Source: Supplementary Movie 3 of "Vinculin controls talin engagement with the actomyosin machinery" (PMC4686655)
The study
The authors express talin mutants and vinculin forms in cultured cells to test how these two proteins link integrin adhesions to actin.

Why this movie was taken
It measures talin turnover in focal adhesions by fluorescence loss after photoactivation (FLAP). Live NIH3T3 mouse fibroblasts on fibronectin express talin tagged with photoactivatable GFP, which a 405-nm laser pulse switches on in a chosen region; the grey signal is the activated talin. Six panels: columns are full-length talin (TalinFL), talin lacking rod domains R4-R10, and talin lacking R1-R10; the top row is control cells, the bottom row cells also expressing VinT12, a constitutively active vinculin. The coloured inset in each panel is a fluorescence intensity plot; its colour scale is not given. The movie opens with a frame marked Pre-activated; images were then taken every 10 s for 5 min on a spinning disk confocal, with a printed clock. Scale bar 5 µm.

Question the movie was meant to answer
How does the activated talin signal in adhesions change over time in each panel, and does it differ between talin constructs or with VinT12?

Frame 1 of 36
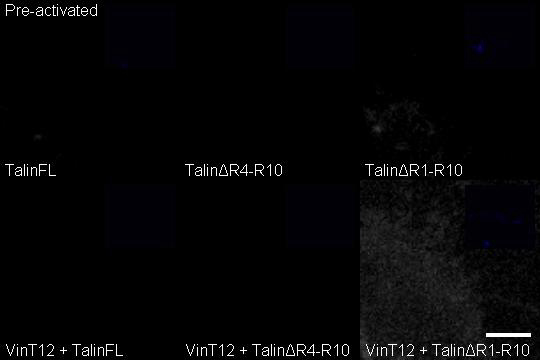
Focal adhesions are the sites where these fibroblasts grip fibronectin. Integrins bind the matrix outside the cell, and talin couples them to actin inside: its head binds the integrin tail, while its rod, a chain of helical bundles, carries actin- and vinculin-binding sites. From other work, tension across the rod can unfold bundles and expose hidden vinculin sites, and bound vinculin adds further links to actin. Deleting R4-R10 removes the central actin-binding region but keeps the R1-R3 vinculin sites; deleting R1-R10 removes most vinculin sites too. VinT12 has a weakened head-tail interaction, so it can bind talin without the usual activation. NIH3T3 cells also have their own unlabelled talin, which probably helps maintain adhesions in every panel.

The adhesions are presumably already assembled, but their tagged talin is still dark. Four panels show almost no signal, apart from a faint spot with TalinFL. The TalinΔR1-R10 control has weak patches, and its VinT12 counterpart a diffuse haze without clear adhesions, perhaps unactivated background or autofluorescence made visible by display scaling. Once a pulse lights a local talin pool, its fading will report mainly how fast molecules leave, with bleaching also contributing. Nothing about turnover can be read yet.

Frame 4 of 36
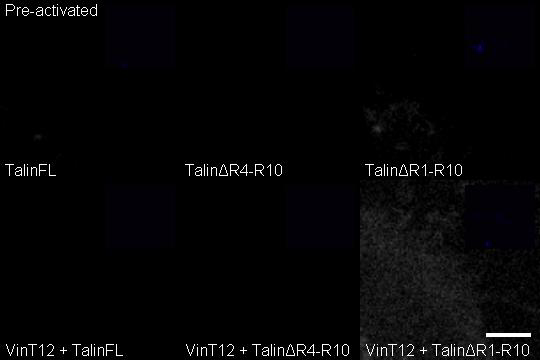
The tagged talin in the adhesions is still dark, and no turnover is visible yet. The Pre-activated label remains and no clock has started, so these frames probably hold one baseline image and cannot show that the adhesions were stable. The faint spot with TalinFL and the weak patches with TalinΔR1-R10 are unchanged. The haze in the VinT12 + TalinΔR1-R10 cell shifts only in its grain, and a faint inset signal drops out, at a level consistent with noise or compression rather than talin moving.

This dark baseline matters because any strong signal after the pulse can then be assigned to newly activated talin. The baseline is less clean for the two TalinΔR1-R10 cells, where background visible at this display scale could make up part of the later signal and make the remaining talin look larger than it is.

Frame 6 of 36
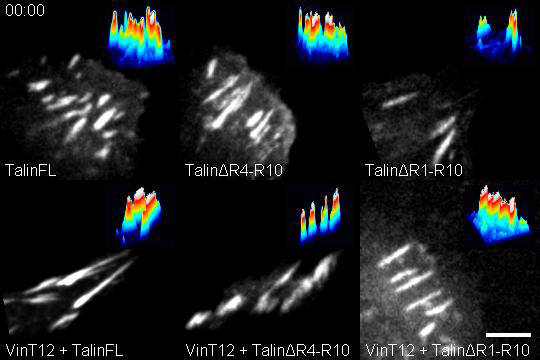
The pulse has switched on the tag, revealing talin already concentrated in elongated focal adhesions in all six cells at 00:00. The adhesions did not assemble in this step; their talin simply became visible. All three constructs reach adhesions, so R1-R10 is not required for recruitment here. The remaining head and R11-R13, which carries the C-terminal actin-binding site, probably suffice, perhaps helped by the cells' own talin.

Both controls with TalinFL and TalinΔR4-R10 also show activated talin between adhesions, probably an unbound or membrane-associated pool. With VinT12 these two constructs show little signal outside adhesions, which would fit active vinculin retaining talin there, but activation area and display scaling could give the same look. The haze around the VinT12 + TalinΔR1-R10 adhesions is partly the baseline already seen. This is the starting point for measuring loss; turnover cannot be compared yet.

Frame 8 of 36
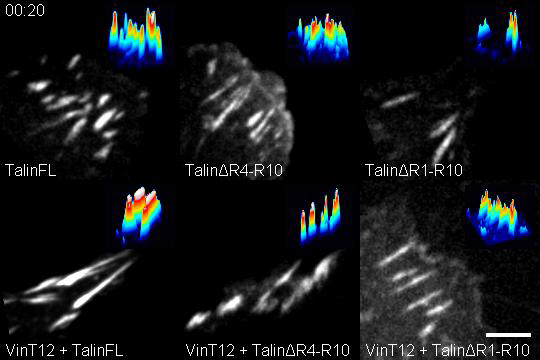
Talin is already leaving some adhesions within 20 s, at rates that differ between cells. In the controls, TalinΔR4-R10 adhesions have lost about a third of their signal. TalinFL and TalinΔR1-R10 lose less, to about 80% and 86%, and cannot yet be separated because part of the TalinFL drop is haze. That haze falls to a third, as expected if unbound talin diffuses away before bound talin lets go.

With VinT12, TalinFL adhesions lose nothing and even brighten by about 6%, perhaps activated talin binding or a small focus change. TalinΔR4-R10 dips by about 9%, so active vinculin holds both better than the deletion alone is held, probably through the R1-R3 sites they share. TalinΔR1-R10 loses about a third despite VinT12, consistent with too few vinculin sites left to retain it. Bleaching alone would not easily explain this difference if imaging was matched, though saturation could hide small losses with TalinFL.

A lobe of the TalinΔR4-R10 control edge has pushed out by about 0.7 µm, so this cell is still protruding. The margin of the VinT12 + TalinΔR1-R10 cell brightens beyond its adhesions while the haze around them falls, as expected if released talin is spreading into unactivated cytoplasm.

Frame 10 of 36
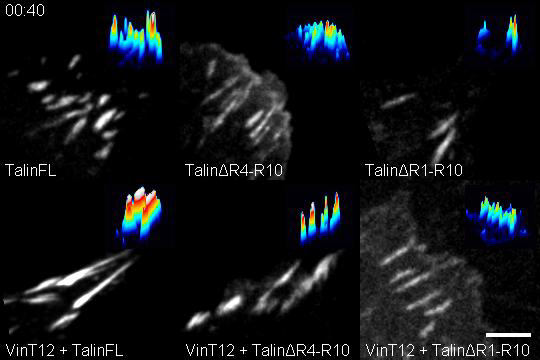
Talin keeps leaving the adhesions while the adhesions themselves stay in place. The dimming ones hold their position and elongated shape, so this looks like exchange rather than disassembly, with unactivated, invisible talin probably filling the vacated sites.

In the controls, TalinΔR4-R10 is down to about half its starting signal, its inset peaks sinking toward the level between adhesions. TalinFL and TalinΔR1-R10 fall more gently and alike, to about 70%. TalinFL is therefore exchanging too, just more slowly than TalinΔR4-R10 in these cells.

With VinT12, TalinFL shows no loss, but TalinΔR4-R10 has slipped to about 84%. Active vinculin therefore slows the release of both, probably by binding R1-R3, yet the construct without the central actin-binding region is already held less firmly than TalinFL. TalinΔR1-R10 has lost half its signal despite VinT12, as fast as TalinΔR4-R10 leaves in the control, so active vinculin does not hold this construct in the same way.

The lobe at the TalinΔR4-R10 control edge has stopped advancing and sits slightly back from its furthest point, so its protrusion was brief. The VinT12 + TalinΔR1-R10 margin is still remodelling beyond its stationary adhesions.

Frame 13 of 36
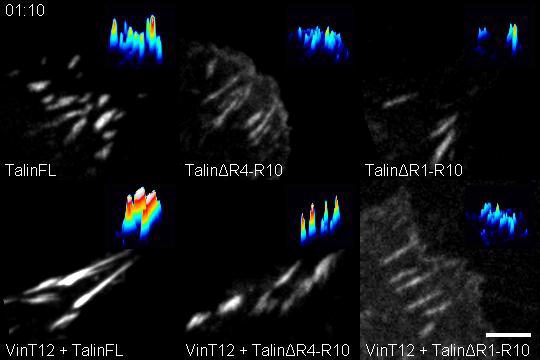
Talin goes on exchanging at very different rates while the adhesions keep their positions and shapes. In the controls, TalinΔR4-R10 is down to about 36% and is also thinning out along the cell edge. TalinFL and TalinΔR1-R10 both stand near 60%; allowing for haze, TalinFL is only slightly ahead. Part of the TalinFL pool is probably held by more contacts along the rod.

With VinT12, TalinFL has still lost nothing, although saturation could hide some loss. TalinΔR4-R10, most of which is below saturation, has now lost about 30%. It leaves far more slowly than the same construct in the control, but about as fast as TalinFL leaves without VinT12. Active vinculin bound through R1-R3 could therefore restore roughly normal retention to this construct without giving it the near-complete hold seen with TalinFL.

VinT12 + TalinΔR1-R10 adhesions are down to about 40% and keep fading towards the cell haze, part of which was there before the pulse. VinT12 therefore still fails to hold talin lacking these sites.

The lobe at the TalinΔR4-R10 control edge has drawn back about 0.7 µm to its starting line and the edge smooths, so that protrusion was not consolidated.

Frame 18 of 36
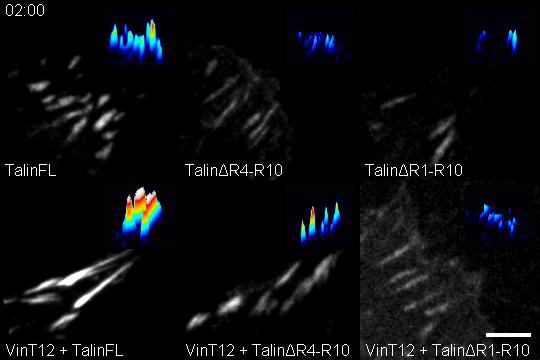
By two minutes, TalinΔR4-R10 in the control has largely exchanged out of its adhesions, which keep their places with about a fifth of their starting signal. The thin lamella and edge darken even more, so the adhesions now stand out as the slower, bound pool against a freer one that has mostly dispersed. A small lobe bulges again beside the notch in this cell's edge at about 01:40 and then fades from view, so the margin is still active, though dimming makes it hard to follow. TalinΔR1-R10 has fallen to about 41% and TalinFL to about 48%.

With VinT12, TalinFL remains near its starting level within its saturated range, while TalinΔR4-R10 is down to about 55%, with all its peaks lower. It still keeps nearly three times the fraction left in the control with the same construct, favouring stabilisation by active vinculin over uniform bleaching. That hold is partial, however: its decline runs close to that of TalinFL without VinT12, which suggests that the missing central region also contributes to retention when vinculin is active.

VinT12 + TalinΔR1-R10 keeps fading, and the haze around its adhesions is now close to its level before the pulse, so most of the activated, mobile talin there has dispersed or bleached.

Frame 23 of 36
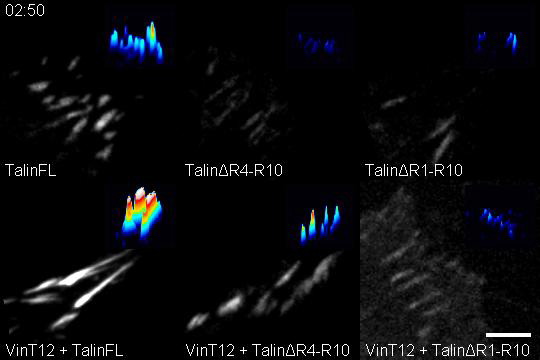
By 2:50, the TalinΔR4-R10 control has exchanged about nine tenths of its activated talin: its adhesions survive only as broken traces, its inset peaks are almost flat, and the lamella edge can no longer be followed. This breakup probably reflects signal nearing the noise rather than adhesions disassembling. TalinFL and TalinΔR1-R10 decline slowly in place, to about 40% and 31%. That TalinΔR1-R10 outlasts TalinΔR4-R10 here argues against retention simply following the number of vinculin sites, though differences between single cells could contribute.

With VinT12, TalinΔR4-R10 keeps about half its signal, five times the fraction left in its control. Active vinculin therefore partly compensates for the missing central actin-binding region, probably through R1-R3. TalinFL keeps about 95%; the slight shrinking of its highest inset peaks could be slow release or bleaching. The gap between these two suggests that the central region still adds to retention when vinculin is active, although they are different cells.

VinT12 + TalinΔR1-R10 adhesions sink further into a haze that has returned to its level before the pulse, so VinT12 still does not retain this construct.

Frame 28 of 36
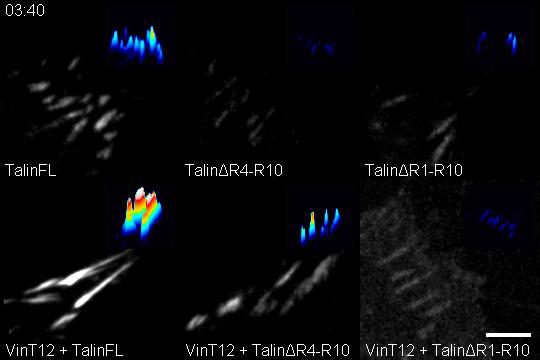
Talin keeps leaving at much the same fractional pace as in the previous minute; each step looks gentler mainly because less activated talin remains to be lost. The TalinΔR4-R10 control has about 6% of its activated talin left, yet thin streaks persist in the same places while the signal around them sinks further. This supports exchange within standing adhesions over disassembly. Control TalinFL and TalinΔR1-R10 each lose a further eighth of what they had 50 s ago. Repeated imaging alone probably does not explain this, because TalinFL with VinT12 loses only about 3% over the same time, or about 5% where it is unsaturated.

With VinT12, TalinFL therefore remains firmly held. TalinΔR4-R10 also loses about a tenth in this interval and stands near 43%, so its talin is still being released, close to the pace of control TalinFL. TalinΔR1-R10 still drains despite VinT12: its last brighter inset peaks disappear while the adhesions stay in place, only just above the slowly dimming cell haze. Their faint persistence may combine a small bound pool with talin exchanging back from the cytoplasm, which this assay cannot separate.

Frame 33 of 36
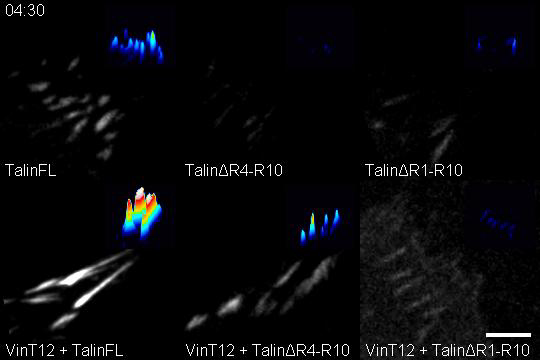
Talin exchange continues steadily, and the ranking between cells holds. In the control, TalinΔR4-R10 has lost almost all its activated pool, leaving scattered traces at the old adhesion sites. TalinΔR1-R10 and TalinFL also keep leaving: TalinΔR1-R10 loses nearly a third of what remained 50 s earlier, reaching about 19%, and TalinFL about a fifth, reaching about 28%. The weaker TalinΔR1-R10 signal lies closer to noise.

With VinT12, TalinFL loses only about 3% and keeps almost 90% of its starting signal. Such small losses under repeated imaging limit how much bleaching can contribute in the other cells, if exposure was matched, although saturation hides part of them. TalinΔR4-R10 falls to about 37%, losing about a seventh in this interval, so its release is slowed rather than rare. Active vinculin probably slows release by clamping talin's exposed sites and adding links to actin, but TalinΔR4-R10 profits less than TalinFL.

VinT12 + TalinΔR1-R10 adhesions and the surrounding cell haze dim together. The haze is now below its level before the pulse, so part of this late dimming is probably bleaching of background rather than talin release.

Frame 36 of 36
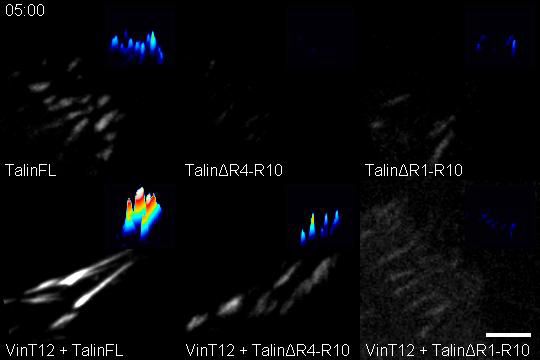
Over the last 30 s talin loss is small everywhere. Control TalinΔR4-R10 has lost almost its whole activated pool, its inset now virtually flat. Control TalinFL drops a little further, to about a quarter of its start, while TalinΔR1-R10, at just under a fifth, changes no more than its noise. With VinT12, TalinFL ends near 86% and TalinΔR4-R10 near 35%, both a few per cent lower. The VinT12 + TalinΔR1-R10 streaks still sit at their old sites but flicker near the noise, so further release there cannot be measured.

Over five minutes, then, VinT12 acts on both constructs that carry R1-R3: TalinFL goes from a quarter retained to nearly all, and TalinΔR4-R10 from almost nothing to about a third. Active vinculin can therefore partly stand in for the missing central actin-binding region, bringing TalinΔR4-R10 to about the retention of TalinFL without VinT12, but not to that of TalinFL with it. Its failure to retain TalinΔR1-R10 fits binding through R1-R3. TalinΔR1-R10 outlasting TalinΔR4-R10 in controls remains unexplained; with one cell per condition, that ranking needs quantification across cells.

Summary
Talin joins fibronectin-bound integrins to actin in focal adhesions, and vinculin binding its rod can add further actin links. Tagged talin was dark before the pulse, apart from weak background mainly in the TalinΔR1-R10 cells. At 00:00 activation revealed all three constructs in elongated adhesions. By 00:20 talin signal was already falling in some adhesions, and over five minutes the adhesions stayed in place, so talin probably exchanged within standing structures. In controls, TalinΔR4-R10 fell fastest: half gone by about 00:40 to 00:50, near 6% at 03:40 and almost nothing at 05:00. TalinFL and TalinΔR1-R10 fell together for the first minute, reaching half at about 01:40 to 01:50, then separated to about 25% and 18%. With VinT12, TalinFL kept about 86%. TalinΔR4-R10 reached half at about 02:30 and ended near 35%, so it was partly stabilised. TalinΔR1-R10 drained despite VinT12, half gone by 00:40, as expected if active vinculin holds talin mainly through R1-R3.

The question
Activated talin decreases in every control cell, fastest for TalinΔR4-R10; TalinFL ends best retained, with TalinΔR1-R10 a little lower. VinT12 nearly stops loss of TalinFL and slows loss of TalinΔR4-R10 to about the pace of TalinFL without VinT12, but does not retain TalinΔR1-R10. Frames 8, 13, 28 and 36 show this, with frame 1 giving the baseline. The movie answers clearly that these cells differ, and roughly how much. It shows one cell per condition, without stated bleaching correction; VinT12 + TalinFL is saturated in places, faint signal is cut to black in some panels, and background raises VinT12 + TalinΔR1-R10. If exposure was matched, the small loss in VinT12 + TalinFL limits how much bleaching can explain elsewhere. In three companion movies TalinFL keeps about 20 to 40% in controls and about 75 to 80% with VinT12, and pooled data show the same direction [PMC7039207]. The ranking of the two deletions in controls needs measurements across cells.

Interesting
First, control TalinΔR1-R10 outlasts TalinΔR4-R10 although it lacks more rod. Retained R1-R3 may not engage vinculin well without the central actin-binding region, or may hinder the shortened rod, since deleting R2-R3 is reported to slow talin turnover in a companion movie. Confidence is low; compare background-subtracted decay across many cells, then in talin-null cells.

Second, TalinΔR1-R10 drains faster with VinT12 than without, keeping about half against three quarters at 00:40. VinT12 might stabilise the cells' own talin and leave this construct in weaker sites. Confidence is moderate for these two cells but low for the cause; repeat in talin-null cells at matched expression.

Third, VinT12 rescues TalinΔR4-R10 only partly. The central actin-binding region may still add to retention when vinculin is active: in a companion movie, talin mutated only at that site keeps about 50% with VinT12, against about 80% for TalinFL. Vinculin's own actin link also seems to matter, because VinT12 with I997A, an actin-binding mutation [PMC5384775], leaves TalinFL at about 45% in another. Confidence is moderate, each being a single cell; combine both mutations and measure the bound fraction across many cells.

